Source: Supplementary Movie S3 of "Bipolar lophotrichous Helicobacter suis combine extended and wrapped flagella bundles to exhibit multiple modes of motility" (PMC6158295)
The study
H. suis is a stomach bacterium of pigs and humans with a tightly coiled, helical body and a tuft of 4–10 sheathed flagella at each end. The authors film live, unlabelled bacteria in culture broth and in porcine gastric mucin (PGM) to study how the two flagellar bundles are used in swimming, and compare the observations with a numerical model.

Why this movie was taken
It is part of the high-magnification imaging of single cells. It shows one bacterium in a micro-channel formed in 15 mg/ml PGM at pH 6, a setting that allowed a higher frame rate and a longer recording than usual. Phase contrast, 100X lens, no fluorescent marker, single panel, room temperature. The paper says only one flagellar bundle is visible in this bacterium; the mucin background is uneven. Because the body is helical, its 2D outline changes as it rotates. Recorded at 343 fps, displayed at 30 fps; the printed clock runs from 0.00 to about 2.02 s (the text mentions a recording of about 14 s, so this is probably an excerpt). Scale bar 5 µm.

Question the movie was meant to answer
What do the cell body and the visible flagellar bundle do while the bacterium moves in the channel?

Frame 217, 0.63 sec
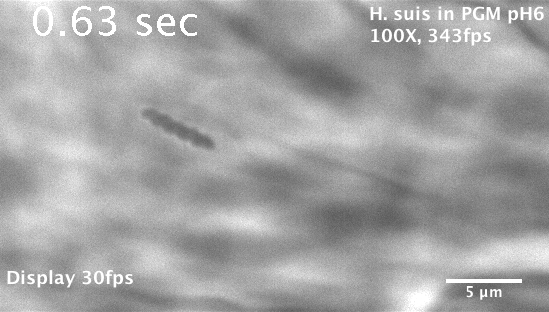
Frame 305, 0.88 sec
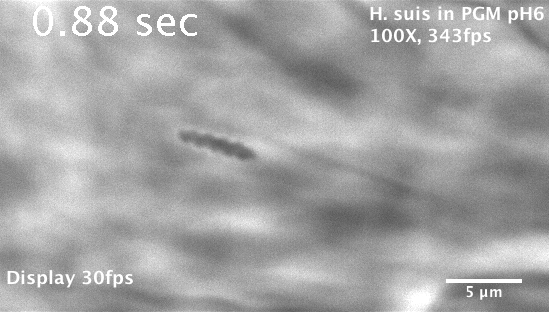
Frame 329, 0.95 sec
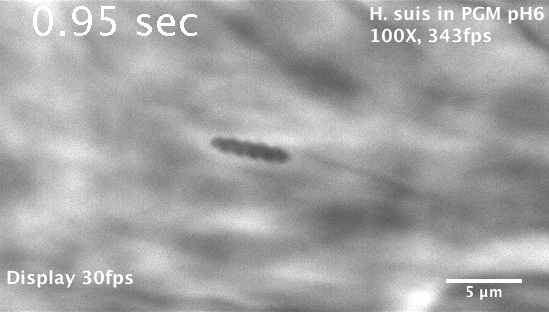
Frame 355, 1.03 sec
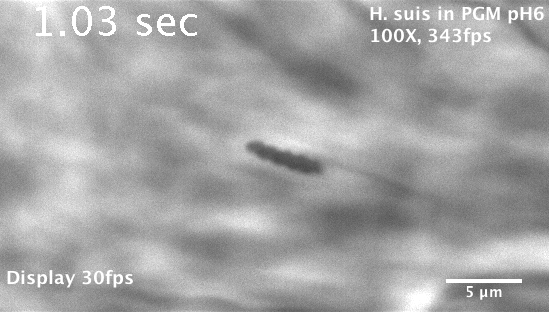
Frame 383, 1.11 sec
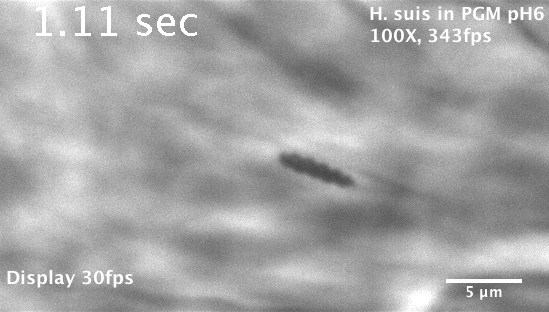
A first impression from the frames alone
Both reverse runs slow and end at almost the same place, so these reversals may be set by location rather than by a timer. Seen in frames: the leading pole stops at nearly the same point in both reverse runs (about 0.64-0.75 s and 1.68-1.75 s). By eye the two stops agree to within roughly 0.1-0.2 µm, after runs of several µm. Slowing to about 20 µm/s begins over the same last µm each time. The two turning points at the opposite end differ by about 1 µm. The notes stressed equal run durations (0.3-0.35 s), but a shared stopping point is a different explanation. Inference: a wall, narrowing or dead end may load the motors or body and trigger or favour switching at this end, while the other end may be set by a timer or a softer boundary. The roll reverses at each turn, so contact alone is not enough; the motors probably still switch. Two events cannot exclude coincidence.

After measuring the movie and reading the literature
Bacterium stops twice at one channel spot
One helical stomach bacterium shuttling in a mucus channel stopped at the same spot, to within about 0.1 micrometre, on both of its two trips to one end; an obstacle there is a reasonable guess, but two visits cannot show that location, rather than timing, sets its reversals.

The tests that would settle this cannot be run here. They need many more visits to each end, and only about 2 s of a roughly 14 s recording is public. What follows rests on one Helicobacter suis cell, with two visits to one channel end and two turns at the other.

The first reader noticed that both leftward runs ended at the same place and suggested that location, not a timer, sets the reversal. The shared stop is real in 2 of 2 visits. Centroid positions along the channel were 13.750 and 13.752 µm. A background built from frames where the cell was elsewhere gave agreement of about 0.02 µm for the centroid and 0.04-0.07 µm for the leading tip. At the other end the turning points lie 1.25 µm apart. The claim of identical braking is wrong: the second run slowed 0.5-1 µm earlier but came to rest at the same spot. Run durations also agree, within 3-14% depending on definition. A timer is therefore not excluded, though place agrees more tightly.

I used the helical outline to follow body roll. In the second left stop the body made about 0.9 turn in the old sense without advancing, as a blocked cell with running motors might. In the first stop it did not: roll had nearly ended and briefly changed sign near 0.64 s. Similar slip occurs at the right end and on departure, so it does not identify a wall. The cell dims towards the left, probably because the channel leaves focus, but brightness is nearly steady in both dwells, so the cell was not simply swimming on in depth.

The most economical account is that an unseen obstacle or channel end fixes the resting place, while ordinary bundle exchange gives the 0.1 s pause. The obstacle is inferred. Whether contact prompts the motors to switch is untested. Coincidence remains at about 30-35%. The paper describes the exchange, 131 ± 47 ms, and cautions about channel geometry; Campylobacter jejuni, also bipolar, pauses similarly when its wrapped filament changes pole.

The text read, Figs 1, 3, 5 and 8 and the supplement report no turning positions. Nearest known work: Leptospira reverses more often with one end in agar; P. putida run episodes in agar are set by geometry; agar dead ends are escaped by motor switching. What is left as new is one measured repeat stop, a small case of a known kind. The other four movies hold no repeat visits.

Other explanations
1. Timed or random switching, the shared stop a coincidence (about 30-35%). FOR: durations agree within 3-14%; a pause is part of the normal reversal. AGAINST: place agrees more tightly than duration. If the left end scattered like the right (one pair only), a match within 0.05 µm would be a roughly 3-5% event; this is my after-the-fact estimate, made on the better of two ends, so it overstates the case.

2. The dwell is simply bundle rearrangement (about 50% as cause of the dwell; compatible with an obstacle). FOR: the paper gives 131 ± 47 ms per transition and says bundle and body slow before the stop; C. jejuni stops while its leading wrapped filament reverses first, which also explains roll continuing after the stop; the extended right bundle fades in the dwell. AGAINST: it does not explain the shared place.

3. Tilt or motion in depth mimicking a stop (about 10%). FOR: dimming towards the left, apparent length 71 vs about 76 px in the dwells, leading tip defocused at 1.80-1.84 s. AGAINST: brightness nearly flat in dwells.

4. Tracking artefact from a median background containing the parked cell: rejected.

5. Chemical cue or adhesion site at that place: not testable here (about 5%).

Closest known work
Nearest: PMC7434897 (opened): Leptospira reverses more often when one end is inserted in agar, i.e. contact raises reversals. Differs: periplasmic flagella; reversal frequency, not repeat stop position; n = 20-24 cells per condition against one cell here.

PMC12205082 (opened): P. putida in agar; run episodes set mainly by geometry, trapped cells often leave by reversal. A population statistic; no repeat visits to one site.

PMC5703839 (opened): cells in agar reach dead ends and escape when the motor switches; waits of seconds.

PMC12820085 (opened): wrapping and direction-dependent bundle state in 1-µm passages; no fixed turning site in passages read.

PMC7332011 (opened): bipolar C. jejuni exchanges which filament is wrapped, with a stop; explains the pause without a wall.

PMC10058440 (opened): review of H. suis motility; no turning positions in passages read.

PMC8092623 (opened): only references matched; not evidence either way.

Left as new: only the measured repeat stop of one H. suis cell at one place, 2 of 2 visits.

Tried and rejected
Background bias from the parked cell (cell-free background gave the same result). Drift (≤0.02 px). Continued swimming in depth during the dwell (brightness nearly flat). Shared braking profile: rejected, run 2 brakes earlier. Spin in place as proof of a wall: rejected, clear in 1 of 2 left stops and also seen at the right end and on departure. Left-right difference in roll timing: kept as a measurement but not relied on, since one left and one right crossing are ambiguous. Roll rates near 60-80 Hz approach the 86 Hz limit of every-second-frame decoding, so peak values are not relied on. Other movies cannot serve as repeat or control.

